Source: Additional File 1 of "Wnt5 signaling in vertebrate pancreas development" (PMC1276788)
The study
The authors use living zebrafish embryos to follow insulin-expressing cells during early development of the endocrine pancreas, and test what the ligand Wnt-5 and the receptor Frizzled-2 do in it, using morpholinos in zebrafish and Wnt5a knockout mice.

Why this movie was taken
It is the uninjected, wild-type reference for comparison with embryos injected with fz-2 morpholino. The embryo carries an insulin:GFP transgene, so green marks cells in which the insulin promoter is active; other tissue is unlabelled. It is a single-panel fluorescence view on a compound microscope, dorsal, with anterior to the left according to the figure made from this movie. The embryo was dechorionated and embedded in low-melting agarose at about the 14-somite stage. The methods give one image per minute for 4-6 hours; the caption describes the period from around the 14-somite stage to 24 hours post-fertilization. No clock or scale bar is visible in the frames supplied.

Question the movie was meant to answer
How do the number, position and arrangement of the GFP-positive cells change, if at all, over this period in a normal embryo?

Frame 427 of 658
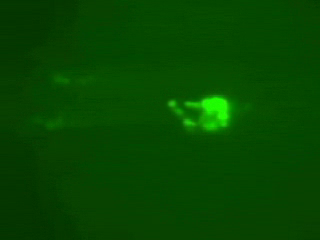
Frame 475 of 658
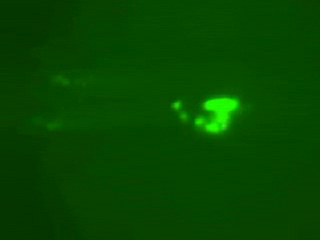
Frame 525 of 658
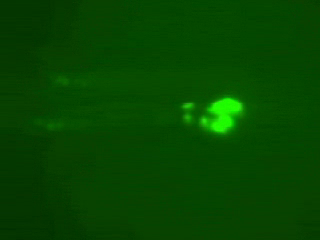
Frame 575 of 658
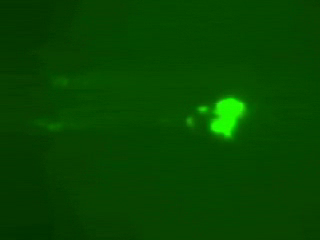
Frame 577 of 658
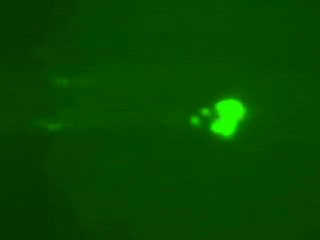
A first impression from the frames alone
Posterior advance fades out after the two sides join, while separate cells keep moving. Seen: the islet's posterior edge advances only slightly after the bridge forms and is essentially still from about frame 563. Over the same late period the separate cells anterior to it continue to travel several times as far. If tissue flow alone carried the cells, islet and stragglers should slow together. Inference: contact among the cells may switch off motility, as in contact inhibition or adhesion-dependent arrest, or the islet may have met a stop signal or barrier at that axial level. The coincidence in time does not prove cause.

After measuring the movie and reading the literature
Young fish islet slows while stragglers catch up
In one normal zebrafish embryo the back edge of the forming islet slowed and then stopped while two separate cells closed in from the front, and the slowing began before the late joining of the two sides, which gives that joining little support as its cause.

No available movie can test the cause. There is one normal embryo, no somite landmarks and no ablation, so what follows separates timing from mechanism.

Seen. Two rows of insulin-positive cells move tailward, meet and condense. The posterior edge slows and then stops. In 5 of 6 edge measures the slowing falls at frames 367-375, from about 0.2 to 0.06-0.10 px per frame; the sixth puts it at 479. Landmarks do not move. From 427 to the end the edge gains about 12 px and both stragglers about 36.

Two parts of the first description fail. The edge advanced another 9-16 px by frame 575, so it was not nearly still. And only 1 of 2 stragglers outran it before then; the other matched the edge and stalled at 509-575 while still detached. Much of the later catch-up crosses a discontinuity at 577 and near-static frames with jumps, so the final plateau has no dependable clock.

The suggested cause, contact on joining, is poorly supported. Slowing mostly precedes the frame-427 bridge, and the upper edge briefly sped up after it. A midline link is already visible at about 193-229, and the front advanced some 45 px afterwards. In the fz-2 morphant, 2 of 2 right-hand groups stop level around frame 126 while separated across the midline beyond frame 301.

Evidence against my reading: the front dropped from 0.35 to 0.15 just after the early link, then recovered to 0.25. The morphant groups touch neighbours on their own side. Two anterior morphant patches stay far short of that level and a faint spot lies beyond it, so there is no shared barrier. A faint signal ahead of the wild-type front could not be tracked automatically before 281, and from 291 to 401 it moved at about 0.17, not slowly.

I infer slowing by position or stage, then compaction, at about 50%; compaction alone 20%; contact 15%; artefact 10%.

The paper reports migration and merging, and Fig. 1 and Additional File 2 show stragglers joining; Figs 2 and 5 show only end states. None of the passages read times the slowing. A normal islet level at somite 4 is in print (PMC5380372), and larval islet cells stay dynamic after clustering (PMC7546031). Leaders reaching a known destination before stragglers is ordinary. What remains new is a timing detail in one embryo, with one morphant in loose agreement.

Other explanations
1. Contact or adhesion stops movement: about 15%. For: the drop after the early link (0.35 to 0.15); the compact islet ends still. Against: rebound to 0.25, about 45 px further travel, slowing before the 427 bridge, a detached straggler that stalls, morphant fronts unjoined across the midline. Same-side contact and a delayed effect are not excluded.
2. Compaction, cells drawn into the cluster from the front: about 20%, and partly true anyway. For: the cluster's anterior edge goes 189 to 209 while the posterior gains about 12; posterior edge retreats 2-4 px after 577. Against: does not by itself explain slowing from 367-375.
3. Recording or brightness artefact: about 10%. For: the 577 jump, near-static late frames, saturated islet, threshold edge. Against: slowing measured in ordinary frames before 575 and at several thresholds.
4. Embryo drift: under 3%; landmarks fixed.
5. Passive tissue flow: not tested here. The paper's rhodamine-labelled cells keep their places while GFP cells pass (Additional File 2).

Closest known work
Nearest: PMC1276788 (source, read by keyword): same embryo; reports migration and merging, not slowing. What is left as new is only the timing of the slowing and its mismatch with midline joining, in one embryo.
PMC5380372 (opened by keyword): normal beta-cell cluster lies at the somite 4 boundary; shifted to somite 3 after PCB-126. A known end level, no kinetics.
PMC5450312 (opened by keyword): endoderm narrows at an even rate until about the 18-somite stage. Stage-linked end of convergence, but mediolateral and whole endoderm.
PMC5818004 (opened by keyword): contact and protrusion-led clustering of endocrine cells; secondary islets in larvae.
PMC7546031 (opened by keyword): cell dynamics persist after clustering, against a simple contact-off switch; secondary islets in larvae.
PMC5536867 (search abstract only): contact inhibition of locomotion in neural crest; different cells.

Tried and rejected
Landmark drift: none of note in wild type; in the morphant the landmark moves 73 to 52 px, so fronts were judged relative to it. Saturation and threshold choice: checked. Automated tracking of the faint posterior signal: failed twice before frame 281, so my earlier claim that it was slow from the start is withdrawn to a by-eye reading. Join height is ambiguous as a contact measure: it falls again after 229 as cells brighten unevenly. Largest-component anterior edge jumps as cells join and leave. No search found a timed stop of principal islet cells.

